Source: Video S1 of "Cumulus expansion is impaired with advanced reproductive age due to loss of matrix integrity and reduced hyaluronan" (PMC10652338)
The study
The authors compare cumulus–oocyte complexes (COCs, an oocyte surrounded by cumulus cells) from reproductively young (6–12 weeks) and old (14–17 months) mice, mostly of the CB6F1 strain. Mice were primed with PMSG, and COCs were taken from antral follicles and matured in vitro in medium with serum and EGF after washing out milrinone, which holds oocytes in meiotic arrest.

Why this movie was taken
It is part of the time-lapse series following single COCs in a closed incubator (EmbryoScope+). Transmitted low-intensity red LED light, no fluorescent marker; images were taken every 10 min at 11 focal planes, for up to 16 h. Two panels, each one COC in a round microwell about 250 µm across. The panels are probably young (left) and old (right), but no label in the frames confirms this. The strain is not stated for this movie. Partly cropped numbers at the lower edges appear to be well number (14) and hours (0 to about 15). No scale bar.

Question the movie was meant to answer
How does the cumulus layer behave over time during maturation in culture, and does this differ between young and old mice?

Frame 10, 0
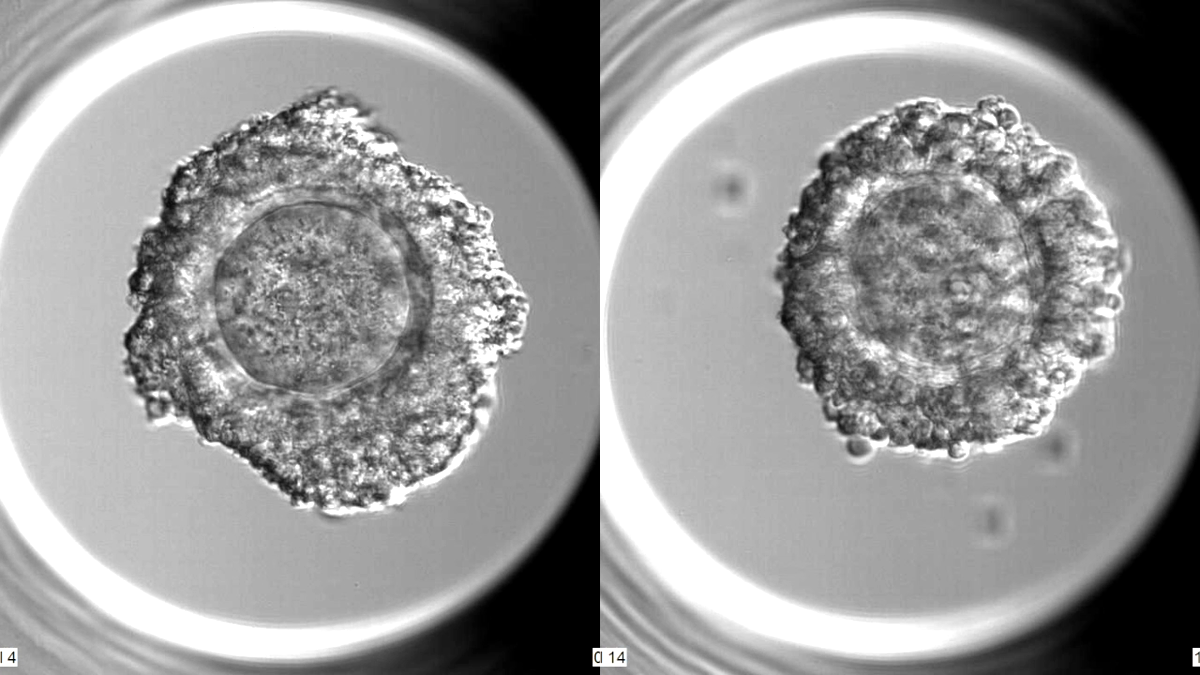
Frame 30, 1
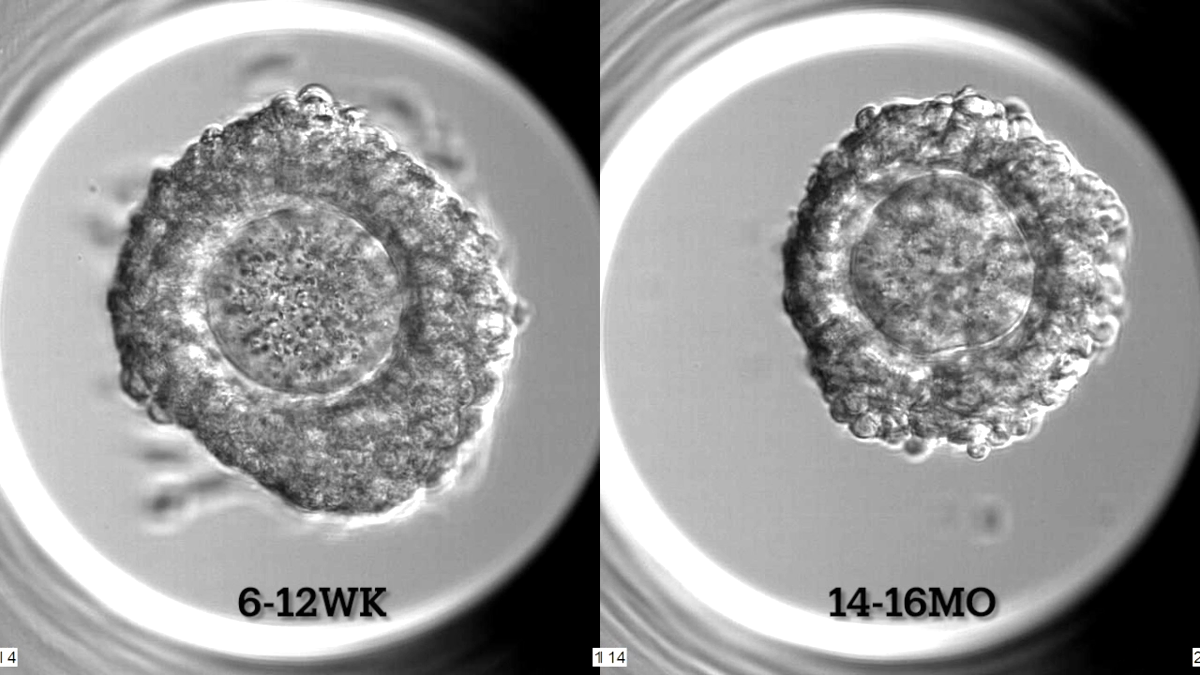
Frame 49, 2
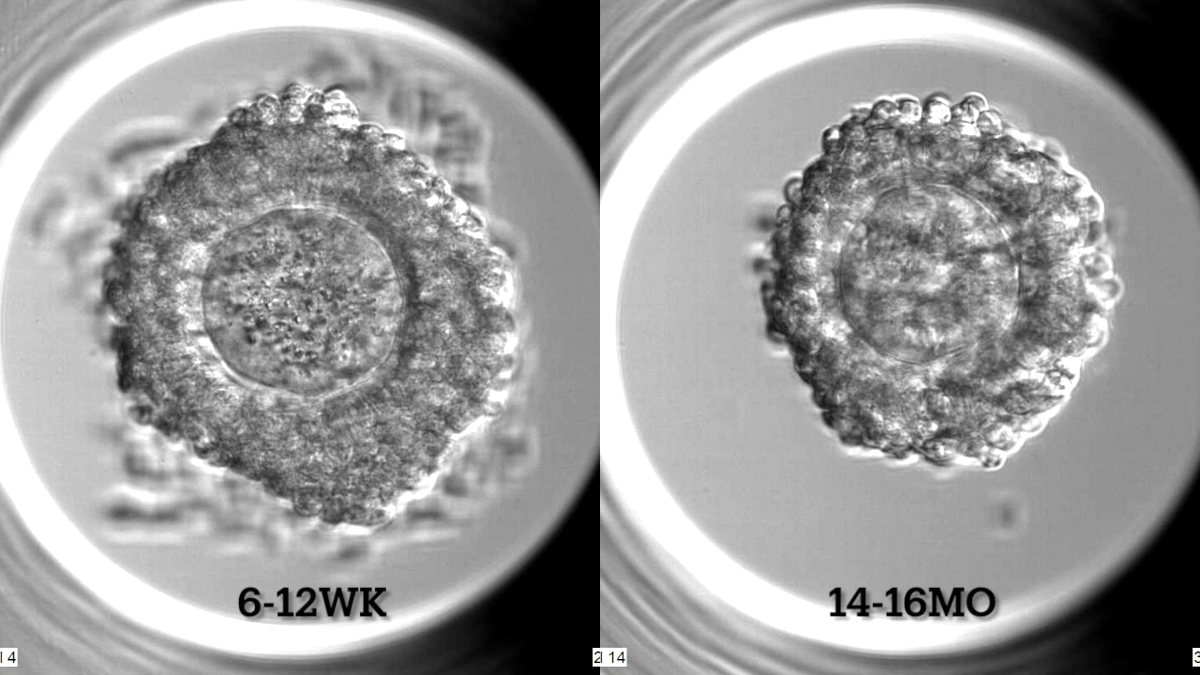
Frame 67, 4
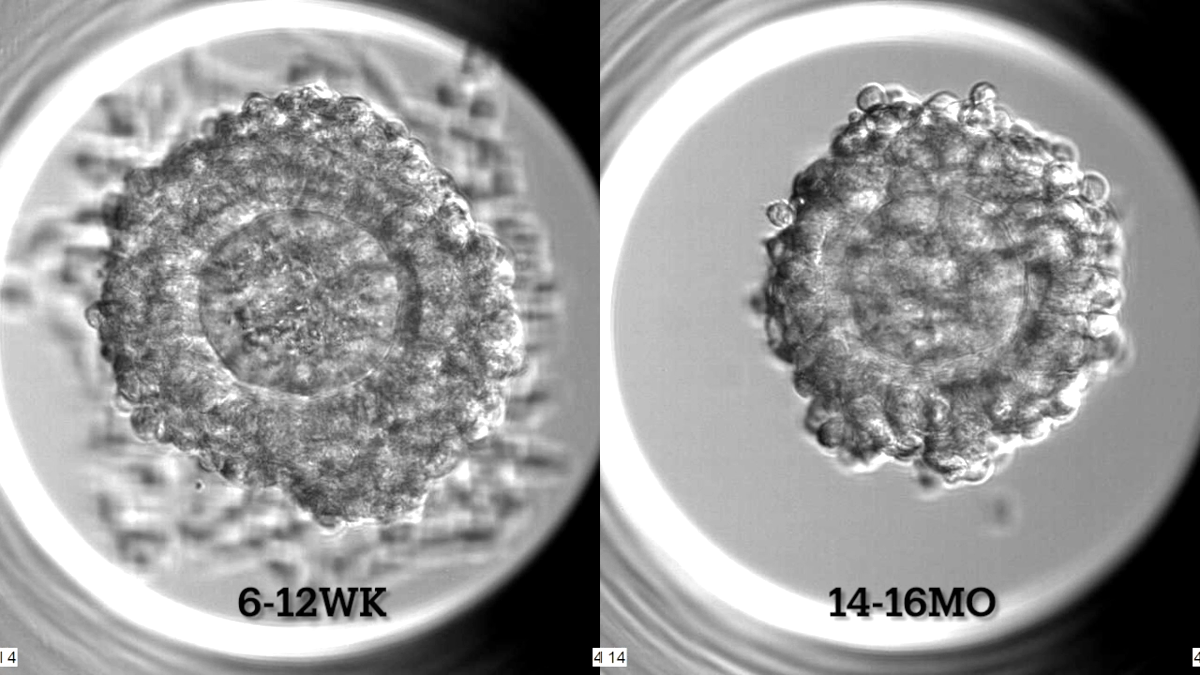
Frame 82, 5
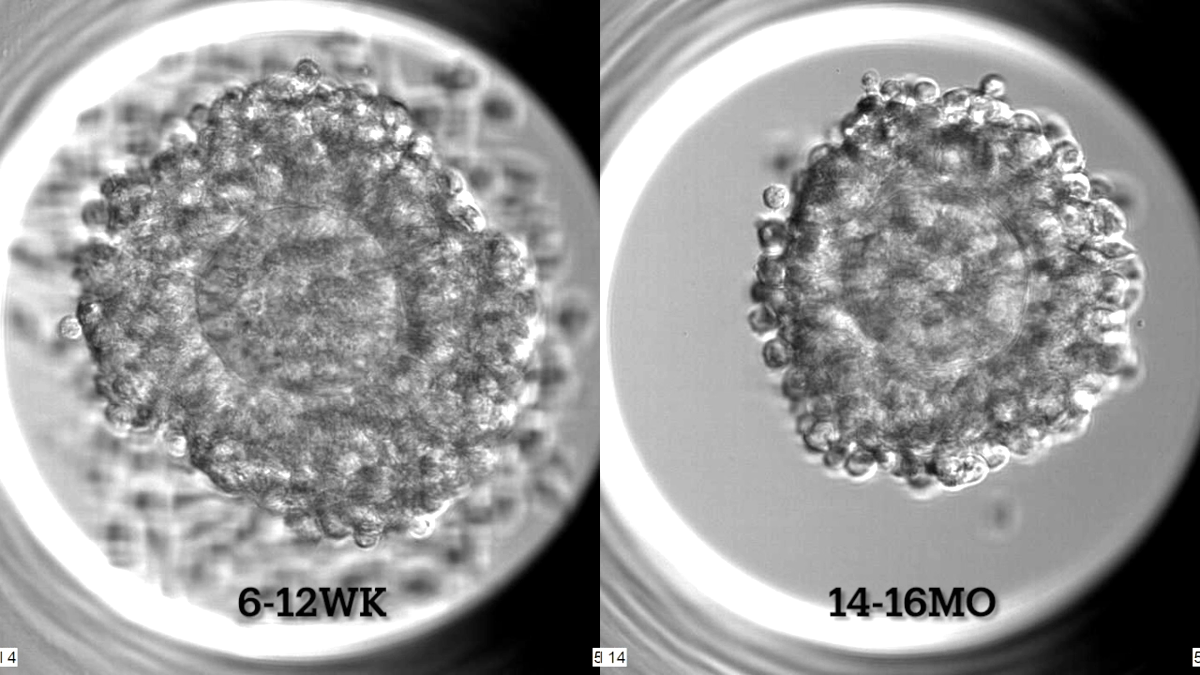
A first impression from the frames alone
Cumulus cells crawl from the young complex hours before its coat expands. Seen: elongated blurred shapes radiate from the young border by about 1.5 h, multiply and reach the wall in places by about 4 h, while the coat above is still compact. The old complex shows at most one small patch. Known: mouse cumulus cells become migratory near ovulation, while hyaluronan swelling needs hours of induction. Inference: EGF and serum may trigger motility in some cells independently of matrix, or the young complex may carry a distinct subset, such as attached mural granulosa or its ragged outer tufts. Motility this soon after release, before any matrix, is not explained by the background.

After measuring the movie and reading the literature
Egg-helper cells spread out before their coat swells
About 1.5 hours into culture, out-of-focus cell-like objects spread from one young mouse egg cluster into the empty well before most of its coat had swelled, while the one old cluster beside it showed none; ordinary sticking of ovarian support cells to serum-treated plastic is the likeliest reason, but this is untested.

What the cells do here, and why, cannot be tested with this file: it has no floor plane, no serum-free or low-attachment well, no matrix inhibitor and no markers. What follows rests on one young and one old complex.

A mouse egg is wrapped in cumulus cells that later swell apart in hyaluronan. The first reader saw cells leaving the young complex before that swelling. The pixels agree for 1 of 1 young complex. The space around it is clear at first. Blurred objects appear at its border at about 1.3-1.6 h and advance image by image. In a strip just outside the border they cover 0% at the start, 40% at 1.6 h and 85% at 3.1 h; around the old complex the strip stays at 2-12%, at 0 of 1 outgrowth. The coat changes by only 3-7 px of about 210 between 1.6 and 3.1 h. It had grown 5% before that, so 'before any matrix' is not shown.

A refocus onto cells present from the start is unlikely but not excluded: border sharpness did fall, yet off-plane debris shows in the old well from the first frame and the young front moves progressively. 'Radiate' is too strong: a few objects are streaks, but measured orientation is mixed and partly horizontal. Floor and crawling are inferences.

The simplest account is adhesion to serum-treated plastic. Granulosa cells from primed mice flatten within 2 h on serum-coated wells and stay round on albumin, although impedance adhesion at that stage did not depend on coating. Here slides stood 9-24 h in serum medium, whereas ordinary cultures used low-attachment plates. EGF or attached mural cells could contribute.

The age contrast cannot be trusted. The old complex is smaller (177 v 202 px) and drifted 49 px early while the young one barely moved.

The passages and supplement text I read do not discuss outgrowth. But Figure 2d shows a similar halo round another compact complex at 2.8 h; its coat had already thickened from 49 to 59 um. The authors' plots follow the coat only. Reported migration belongs to expanded complexes or to inhibitor treatment after 12 h. I found no printed description this early from intact mouse complexes, though the group's earlier movies were not seen. It is a modest new case of a known behaviour.

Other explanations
Contributions can overlap, so these do not sum to 100%.
1. Early EGF-driven motility (15%). For: EGF in the medium; EGFR and FAK linked to cumulus shape and migration. Against: published adhesive and migratory behaviour belongs to expanded periovulatory COCs, and migration is called low in unexpanded ones. No EGF-free condition here.
2. Distinct subset, such as attached mural granulosa or ragged tufts (20%). For: ragged outline at time 0. Against: outgrowth spans 265-300 degrees of arc at frames 27-51. No marker.
3. Refocus or sinking exposing cells present from 0 h (7%). For: border fine detail fell from 16.3 (frame 13) to 11.2 (frame 51) and oocyte granules sharpened near frame 27; the rim-sharpness check was too noisy to settle it. Against: fronts advance image by image, and off-plane debris is visible in the old well from frame 1.
4. Passive shedding or sinking of loose cells (8%). Against: the field stays continuous with the border and advances outward; the weak orientation result does not help exclude it.
5. True age effect on adhesion (8% from this pair). Against: n = 1 per age, old COC smaller (177 v 202 px) and mobile early; the authors note fewer cumulus layers in old COCs.

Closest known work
Nearest opened: PMC10628455 (passages). Granulosa cells from eCG-primed mice attach and elongate within 2 h on serum-coated wells. Same: priming, serum, time. Differs: dissociated granulosa cells, not an intact COC. It also cites Akison 2012 for adhesion and migration of expanded COCs. Left as new: the timing of outgrowth from an intact COC before most swelling, in 1 COC here plus 1 in Figure 2d.
PMC9562117 (passages; same group): EmbryoScope COCs with 4MU; cites low migration in unexpanded COCs. No early outgrowth found in passages; its figures and movies not seen and may show it.
PMC10239409 (keyword): same system and ages; nothing found.
PMC13419792 (passages): cells leave the matrix for the well edges from 12 h under a proprotein convertase inhibitor; differs in time and cause.
PMC5805282 (passages): fibronectin, EGFR and FAK in granulosa shape and cumulus expansion.
PMC6935177 (keyword): plated cells, no early outgrowth.
Akison 2012 not found; known only through citations.

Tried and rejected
Radial pattern: not supported by an orientation test checked on synthetic patterns. Old-panel index above zero: small, mostly debris and border blurs by eye. Late frames of the well-mask index are unusable because the coat fills the mask. Rim-sharpness focus check: inconclusive. Right-clock lag as cause of the contrast: offset is the wrong way. Threshold or area effect as cause of the contrast: rejected by the matched-strip test at four thresholds. Strictly flat coat: weakened, +3 to +7 px from frame 27 to 51. Searches for COC attachment to plastic and early live cumulus motility: no direct match.

